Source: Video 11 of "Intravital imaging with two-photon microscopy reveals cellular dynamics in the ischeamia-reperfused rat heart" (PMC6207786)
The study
The authors film the beating heart of living, anaesthetised, ventilated rats by two-photon microscopy. The chest wall is removed and a suction stabiliser with a coverglass holds the front wall of the left ventricle. They image heart tissue with and without ischaemia/reperfusion (I/R), made by closing and reopening the left anterior descending coronary artery with a balloon snare.

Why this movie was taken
It belongs to the I/R series and was filmed after a prolonged protocol (1 h ischaemia, 1 h reperfusion, according to the matching figure) in a transgenic Lewis rat expressing GFP ubiquitously. Green is GFP; red is injected Texas Red-labelled 70-kDa dextran, used to show blood flow. Single merged view, 15 frames/s, said to play in real time; no clock is printed. The scale bar in the frames reads 25 µm (the supplement text says 100 µm, the figure legend 20 µm).

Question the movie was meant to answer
After prolonged I/R, how are the green and red signals distributed in the muscle and small vessels, and what moves or stays still?

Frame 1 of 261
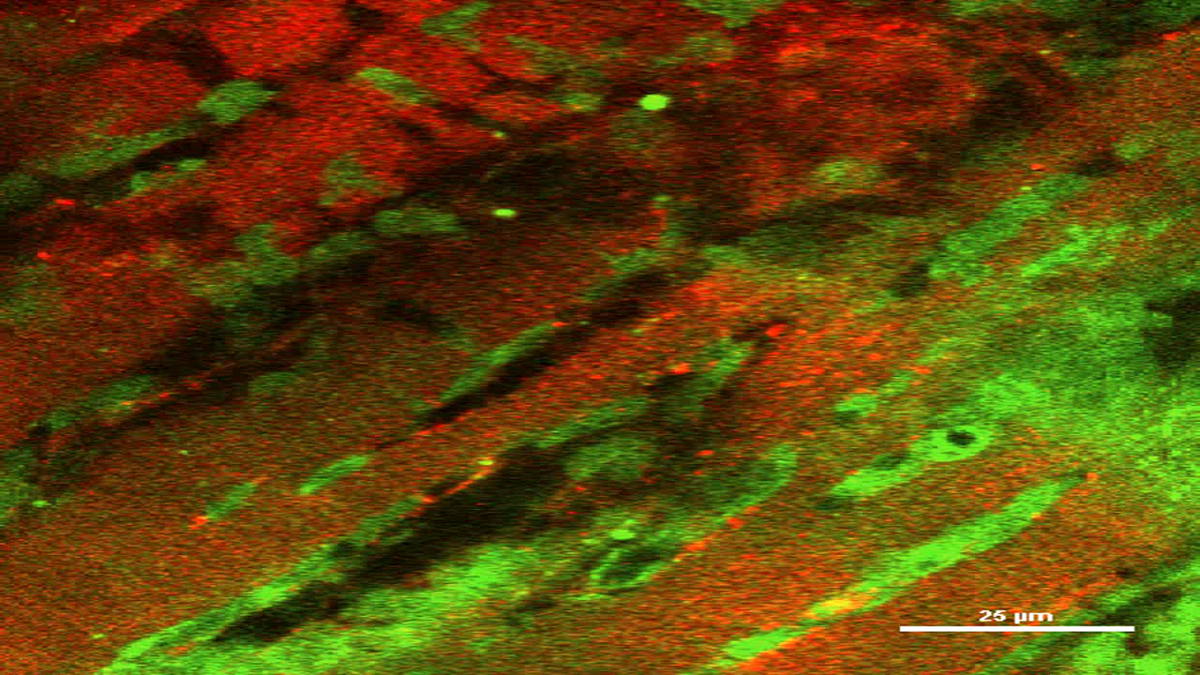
This is the outer wall of the rat left ventricle, where long cardiomyocytes lie side by side with capillaries threaded between them, delivering the oxygen that contraction continuously demands. In a healthy heart, plasma carries the 70-kDa dextran through these capillaries while endothelium and intact muscle membranes largely keep it out of the cells. Every cell type here should carry GFP, so cytoplasmic GFP also serves as a rough test of whether a membrane still holds its contents. After an hour of ischaemia and an hour of reperfusion, the movie asks whether both barriers, and flow itself, have survived.

The barriers appear to have failed over much of this tissue. Signal in the dextran channel fills broad, muscle-sized territories, strongest in block-like profiles in one region, instead of outlining narrow vessels as in the same study's uninjured heart. Those territories hold little GFP, so the cardiomyocytes have probably lost membrane integrity, leaking GFP and admitting dextran, though autofluorescence could contribute. Slender cells between the fibres keep GFP and are probably endothelial or other interstitial cells; one side of the field also retains broader GFP. Dark elongated gaps beside some of them may be vessel lumens without detectable dextran. That alone does not show poor perfusion: the study's footage from before ischaemia also contains dark, branching vessels.

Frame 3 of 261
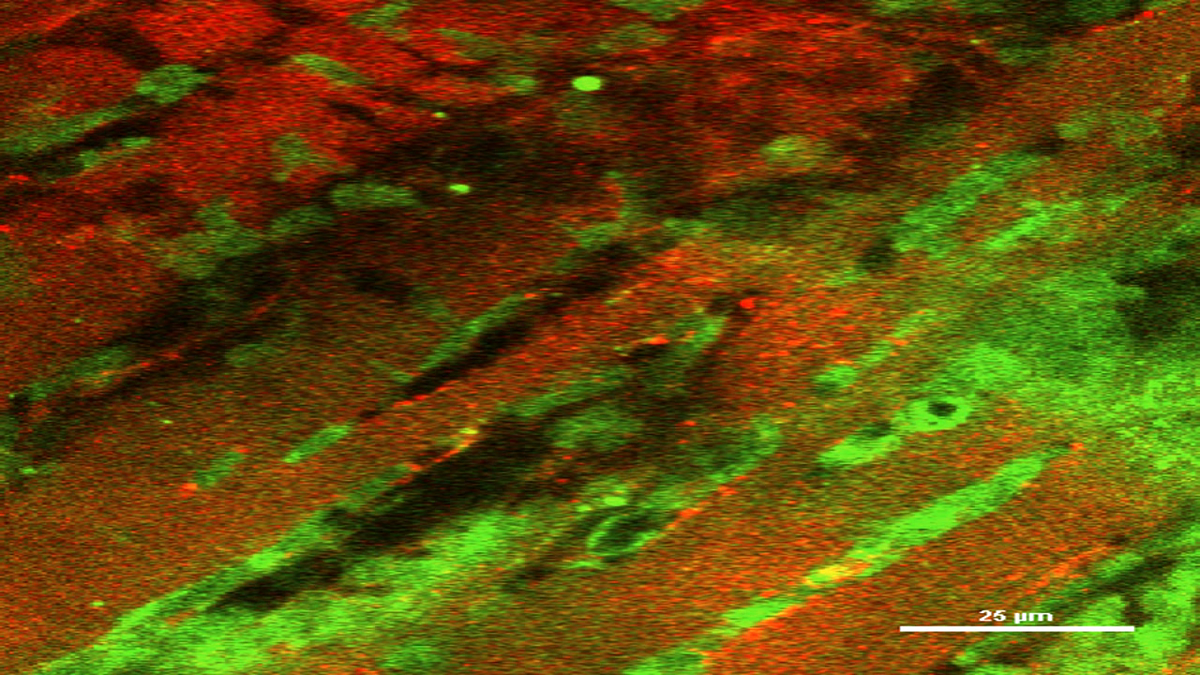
The ventricular wall is moving as a connected tissue: over roughly 0.13 s, cardiomyocytes, interstitial cells and the gaps between them travel together by several micrometres, keeping the same neighbours. The beating heart or ventilation probably carries this stabilised patch. The dextran-filled, GFP-poor fibres move with the rest, but that does not show that they are contracting, because dead muscle can be dragged by living muscle around it. Displacement is larger toward the dextran-rich blocks than near the GFP-rich fibres, yet line-by-line scanning during motion could produce such shear.

Relative to the tissue, little changes. The dark gaps beside the slender GFP-positive cells neither fill with dextran nor show a clear passage of blood cells, and bright particles largely keep their places beside nearby cells. That fits stalled perfusion if these gaps are capillaries, though two frame intervals are too brief to establish it. The unchanged division between GFP-poor and GFP-retaining territories indicates that the leakage mostly preceded filming.

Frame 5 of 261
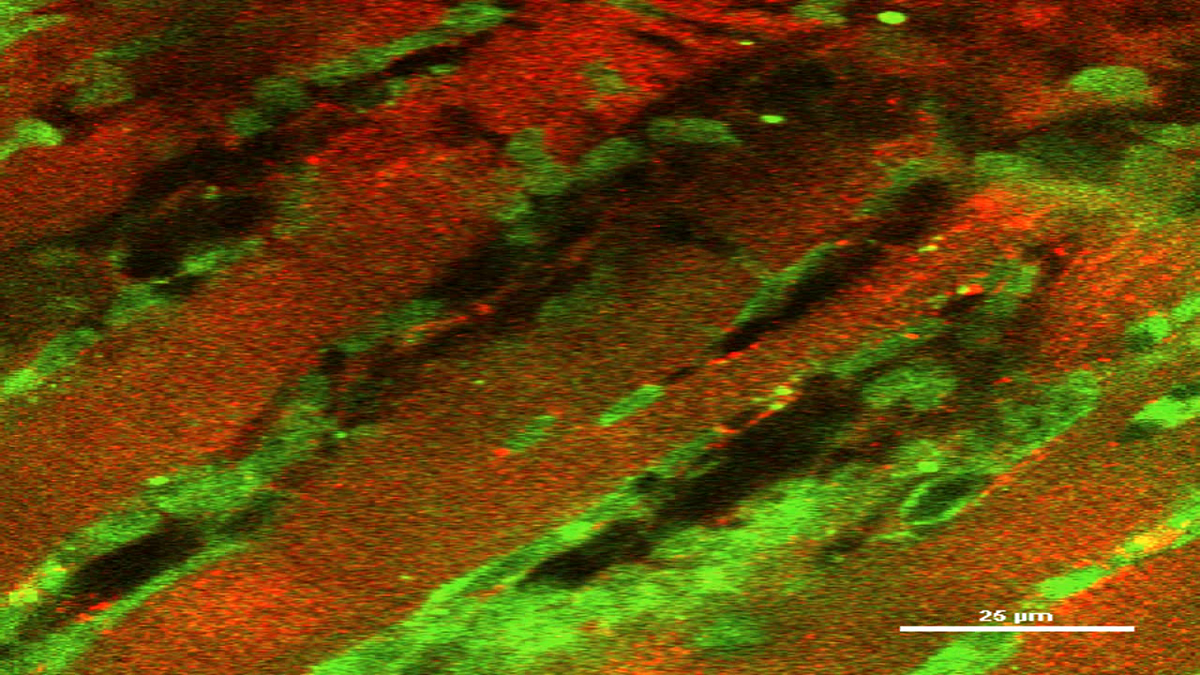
The ventricular wall is being carried through the imaging plane by a fast mechanical pulse, probably the heartbeat acting on stabilised muscle. Within about 0.13 s the cells shift roughly 35 µm, oblique to the fibre axis. Frame by frame, GFP-rich tissue seems to lead and dextran-rich fibres to follow, but both end with nearly equal displacement. That matches a wall moving during a line-by-line scan, so the regional difference raised earlier probably was distortion, not a mechanical boundary. Neighbouring cells keep almost the same spacing, so these fibres show no clear local shortening, although another beat phase might.

The shift brings in another dark channel bordered on both sides by GFP-retaining cells, with dextran-positive spots along its edge. This strengthens the reading of such gaps as vessels, probably with surviving endothelium but little tracer inside. Already visible gaps remain dark and the spots beside them keep their places, still consistent with absent or very poor flow.

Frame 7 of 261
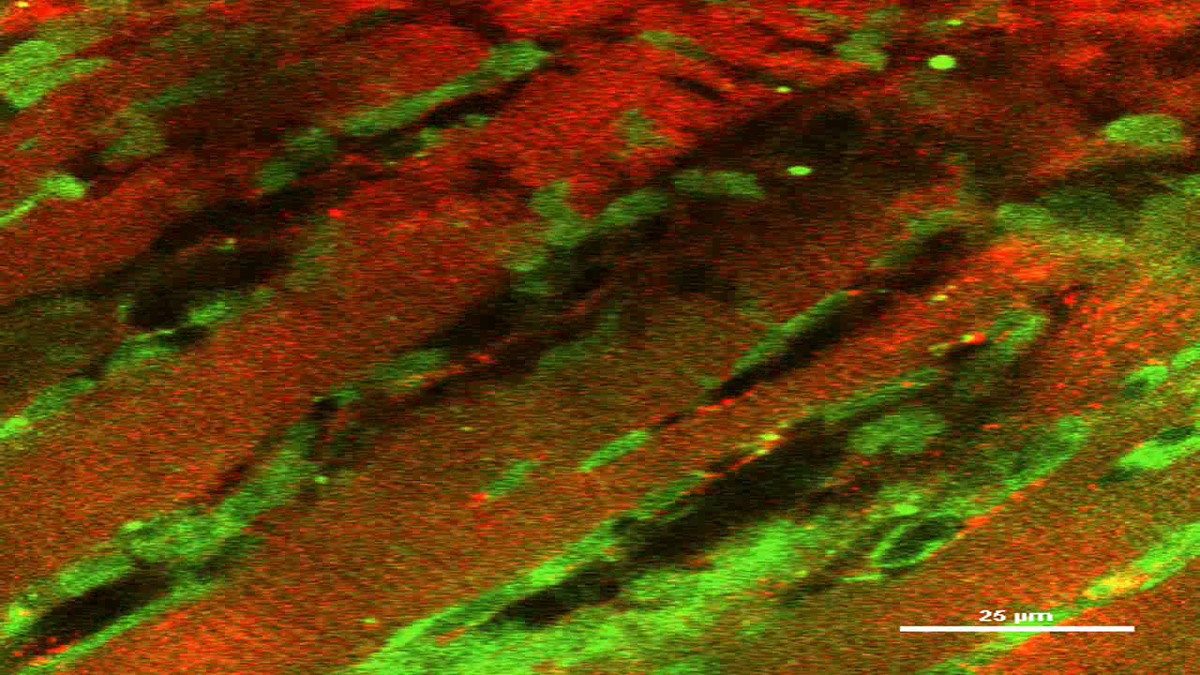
The wall has left its fast pulse and entered a slower turning phase, probably the quiet part of a beat. Cells shift about 8-10 µm in the same 0.13 s, mostly at right angles to the pulse; the display is stretched along the pulse direction, which makes this crosswise motion look smaller than it is. Motion toward one side fades as the dextran-rich blocks shift, then reverses near the GFP-rich fibres, while the crosswise drift stays steady. Because the wall turns during the scan, the fibres look stretched and tilted; I would not read this as muscle relaxing.

The calmer interval is a better look at the vessels. The gaps remain dark, the GFP-retaining cells still border them, and bright spots along their edges keep their places. A small GFP ring, perhaps a capillary cut obliquely, also contains no clear dextran. These spaces therefore hold little detectable tracer, but whether blood moves in them is a separate question: unlabelled red cells would be invisible in tracer-poor plasma, and vessels can look equally dark in this study before ischaemia. The pattern of leaky and GFP-retaining tissue is unchanged.

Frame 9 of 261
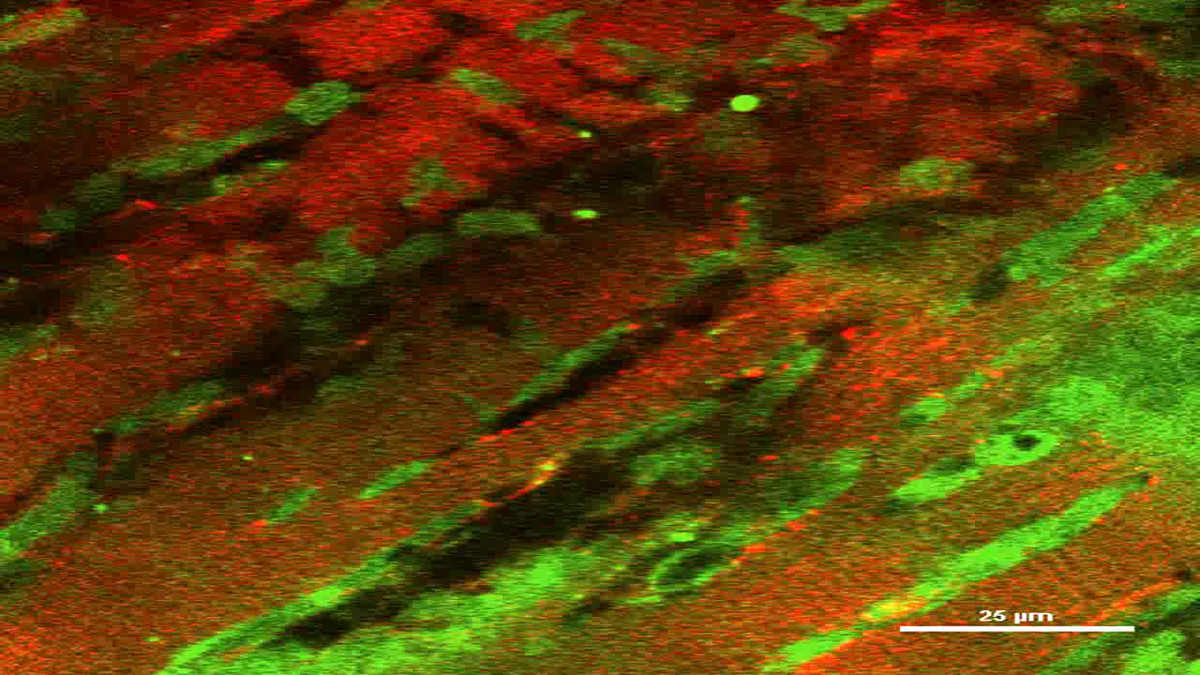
The wall is now swinging back: cells return about 20-25 µm in 0.13 s along nearly the line they were thrown out on, so this is the recoil half of the excursion and not a new pull. The return gathers speed gradually, with GFP-rich tissue starting slightly before the dextran-rich blocks, as expected if motion builds partway through a scan. Neighbouring slender cells keep nearly the same spacing, so these fibres still look carried along, by the heartbeat or another whole-wall movement, with no visible shortening of their own.

The return brings back a broader GFP-retaining territory, probably muscle with intact membranes, right beside a GFP-poor, dextran-positive fibre. Injury therefore seems patchy at the scale of single fibres. Within it, a GFP-positive ring encloses a void about 3 µm wide, which could be a narrow capillary cut across or a vacuole; it contains no clear dextran. The older ring and gaps also remain dark, with their edge spots in place, so one full out-and-back movement has not visibly moved tracer into them.

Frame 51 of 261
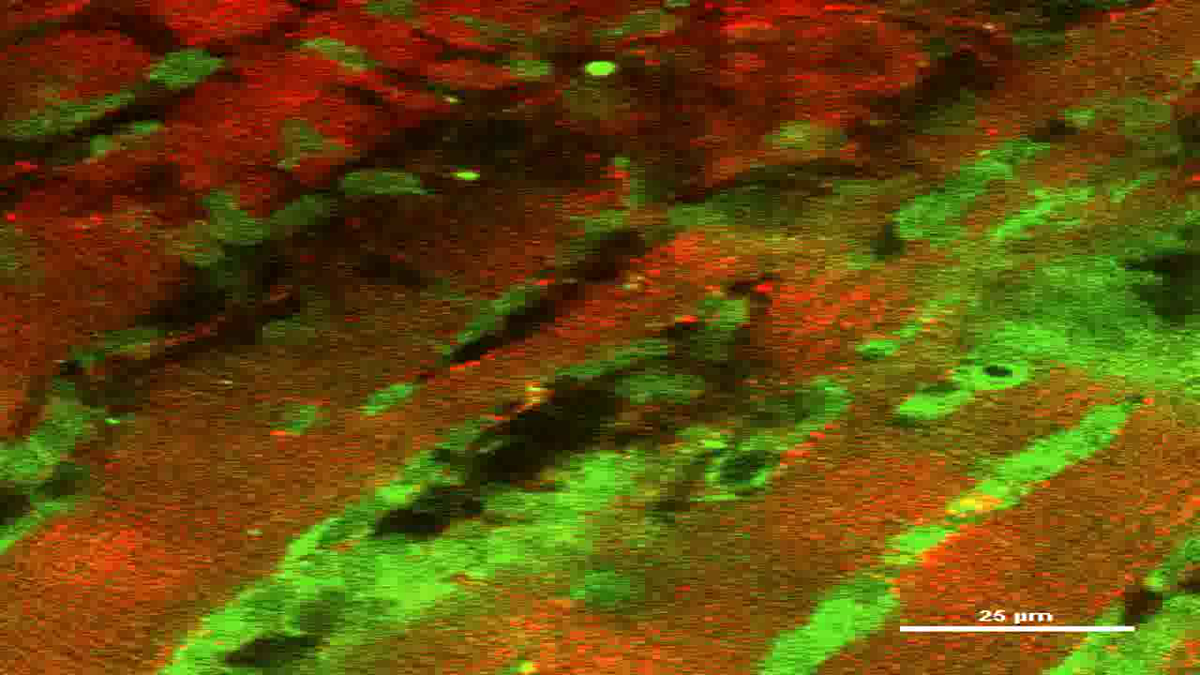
The ventricular wall keeps cycling through the same excursion, and the injury it carries looks fixed. The latest excursion lasts about 0.5 s: cells are thrown outward within roughly 0.13 s, hover, then return more slowly by a different path to nearly the same place. Anaesthetised rat hearts usually beat several times per second, so if playback is truly real time this period fits ventilation, or a markedly slowed heart.

After about 2.8 s, the same slender cells retain GFP beside the same GFP-poor fibres, so no further membrane failure is evident on this timescale. The wide gap and the GFP-positive rings still lack clear dextran, while spots along their edges keep their neighbours. Repeated deformation has not drawn tracer into them from the dextran-positive tissue alongside, so tracer is either not free to move or is walled off. This does not measure flow: unlabelled red cells passing through tracer-poor plasma would leave no mark, so no-reflow remains possible, not shown. The larger ring's rounder outline, caught as the next throw begins, probably reflects scan distortion rather than vessel dilation.

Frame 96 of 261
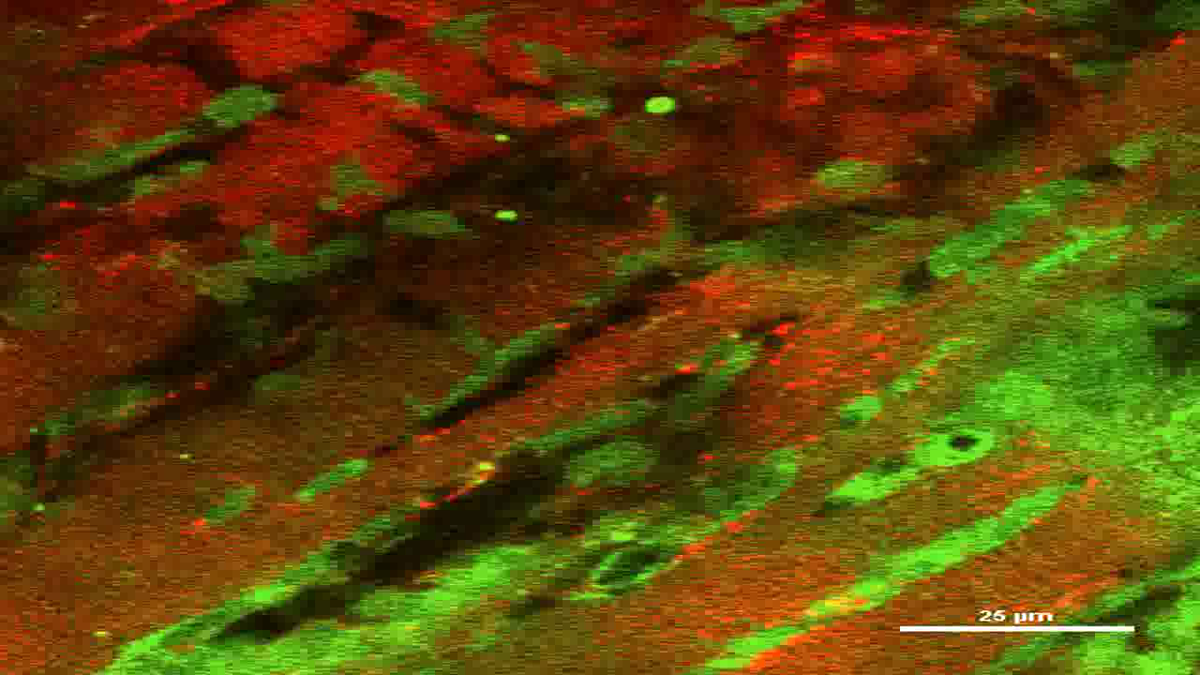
The injured muscle and its vessels look unchanged after another 3 s: the wall keeps cycling about every 0.53 s, and the same GFP-retaining cells border the same GFP-poor, dextran-positive fibres. The tissue comes back within about 1 µm of where it stood four cycles earlier, so one steady rhythm dominates. Ventilation or a slow heart could each produce it.

That repeatability also tests the larger ring. It rounds at the start of the fast excursion and lengthens at other phases, supporting scan distortion or passive deformation over lasting dilation. Both rings and the gaps still show no clear dextran, and spots along their edges stay beside the same cells. Small, round, bright GFP-positive bodies, about 2-3 µm across, near the dextran-rich fibres also keep their neighbours. They are probably cell fragments or lodged platelets, and are not being carried along in blood. No GFP-positive blood cell visibly crosses the wide gap either, which is compatible with no-reflow but too weak to establish it, because such cells are rare and red cells would not show.

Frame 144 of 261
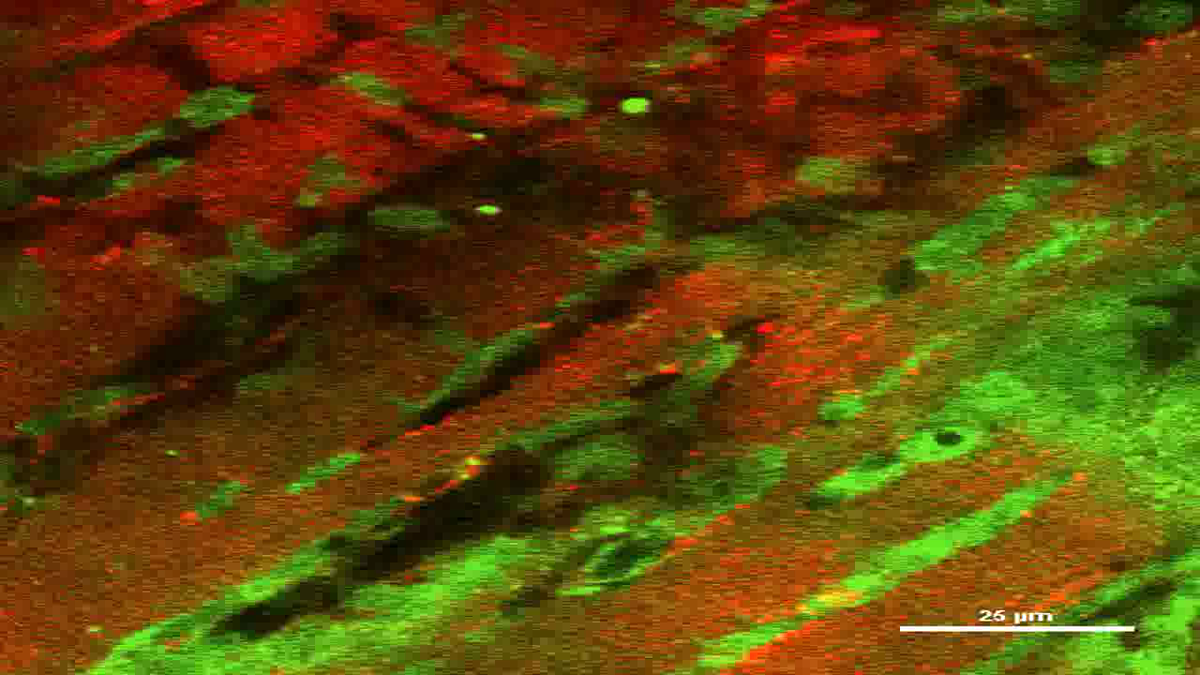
The injured wall keeps its established state through another 3.2 s: the same slender cells retain GFP beside the same GFP-poor, dextran-positive fibres, so no new membrane failure or flow is evident. Residual offsets of about 1-3 µm carry neighbouring cells together and fit a slightly different phase of the motion, not cell migration.

Each cycle throws the cells outward within about 0.1 s, then returns them over roughly 0.25 s. So abrupt an onset makes me lean back toward a heartbeat, which would be plausible if playback is slower than real time; ventilation remains possible.

At the far end of the excursion, a dark profile about 10-15 µm across, partly bordered by GFP-positive cells, also lacks clear dextran. It could be a small venule, in which case the missing tracer is not confined to capillaries, but its darkness says nothing about whether red cells move inside. The oval GFP-positive bodies among the dextran-rich fibres could be interstitial cells, nuclei or infiltrating leukocytes; a crawling leukocyte would barely move in three seconds.

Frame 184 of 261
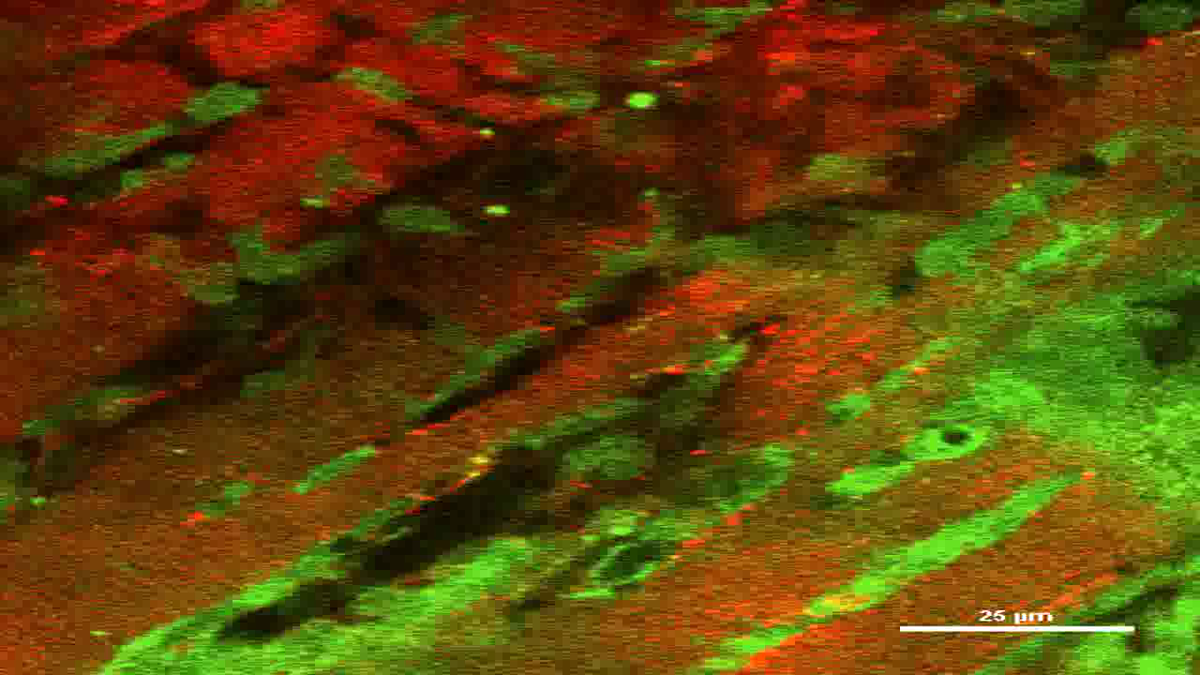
The injured muscle and its vessels hold steady through another 2.7 s, about five cycles. Offsets of roughly 1 µm are shared by neighbouring cells, the same cells retain GFP, and the rings and wide gap gain no clear dextran even though each cycle moves them tens of micrometres.

That contrast raises a question: how did dextran reach these fibres if the nearby vessels hold almost none? One guess is that it leaked in while plasma carried more tracer, and that the lumens have since cleared or been plugged; part of the fibre signal could instead be autofluorescence. The contrast does not require plugging: in the study's shorter reperfusion movie, muscle also outshines the lumen of a large vessel beside it. If the wide gap were an open, oedematous space between cells, I would expect leaked dextran to enter it, so a tracer-poor vessel lumen fits better, though its outline is irregular.

The spots on the gap's wall, some carrying both signals, keep their place to within about half a micrometre throughout each excursion. They are probably dextran trapped in endothelium or perivascular macrophages, or autofluorescent granules, since free plasma tracer would shift.

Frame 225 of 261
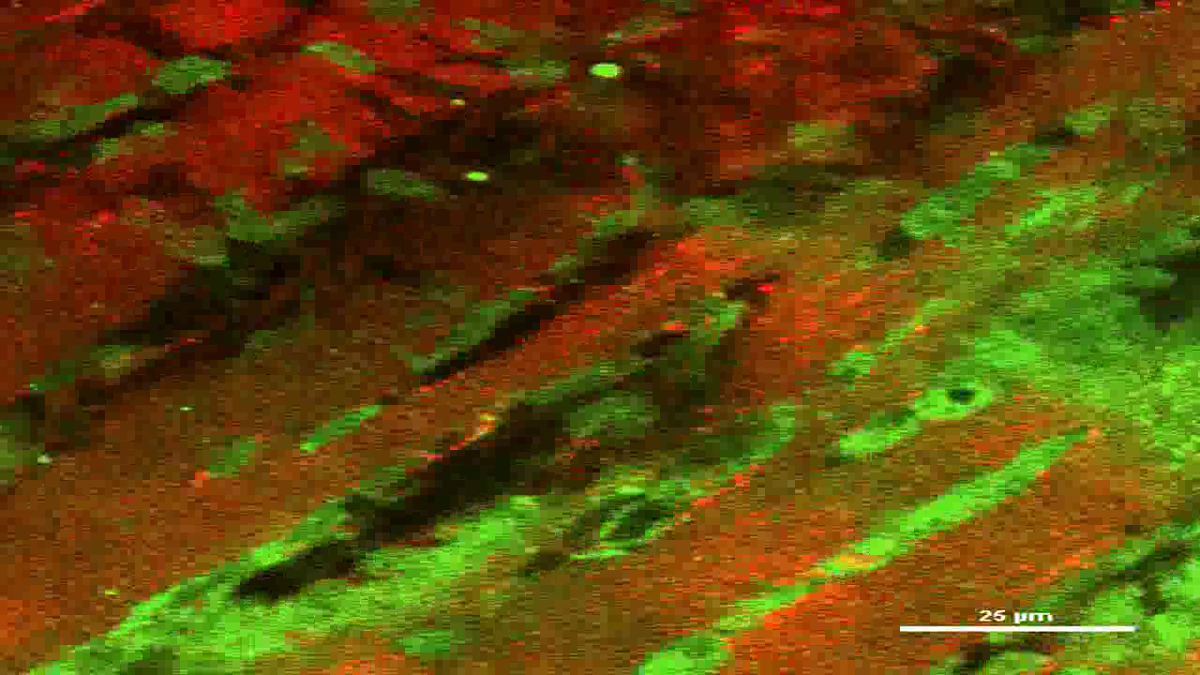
The injured wall remains in the same state after another 2.7 s, about five cycles. GFP-poor, dextran-positive fibres still adjoin the same GFP-retaining cells, and neither the rings nor the wide gap gains clear dextran, so I see no sign of tracer returning or of further leakage. The few-micrometre shear between the dextran-rich blocks and the GFP-rich tissue fits the scan catching the start of the next fast pull, not a new deformation of the muscle.

A GFP-positive body, close to round and about 8 µm across once the stretched display is allowed for, keeps its place beside the gap's wall and the larger ring throughout the excursion. It could be a perivascular or endothelial cell, or a leukocyte lodged in the vessel. Capillary plugging by leukocytes and platelets is a described feature of reperfused hearts (PMC12295318), but this body's position does not establish that it lies inside a lumen. Packed red cells, if they carry little GFP in this strain, could account for the surrounding darkness, though none are resolved here.

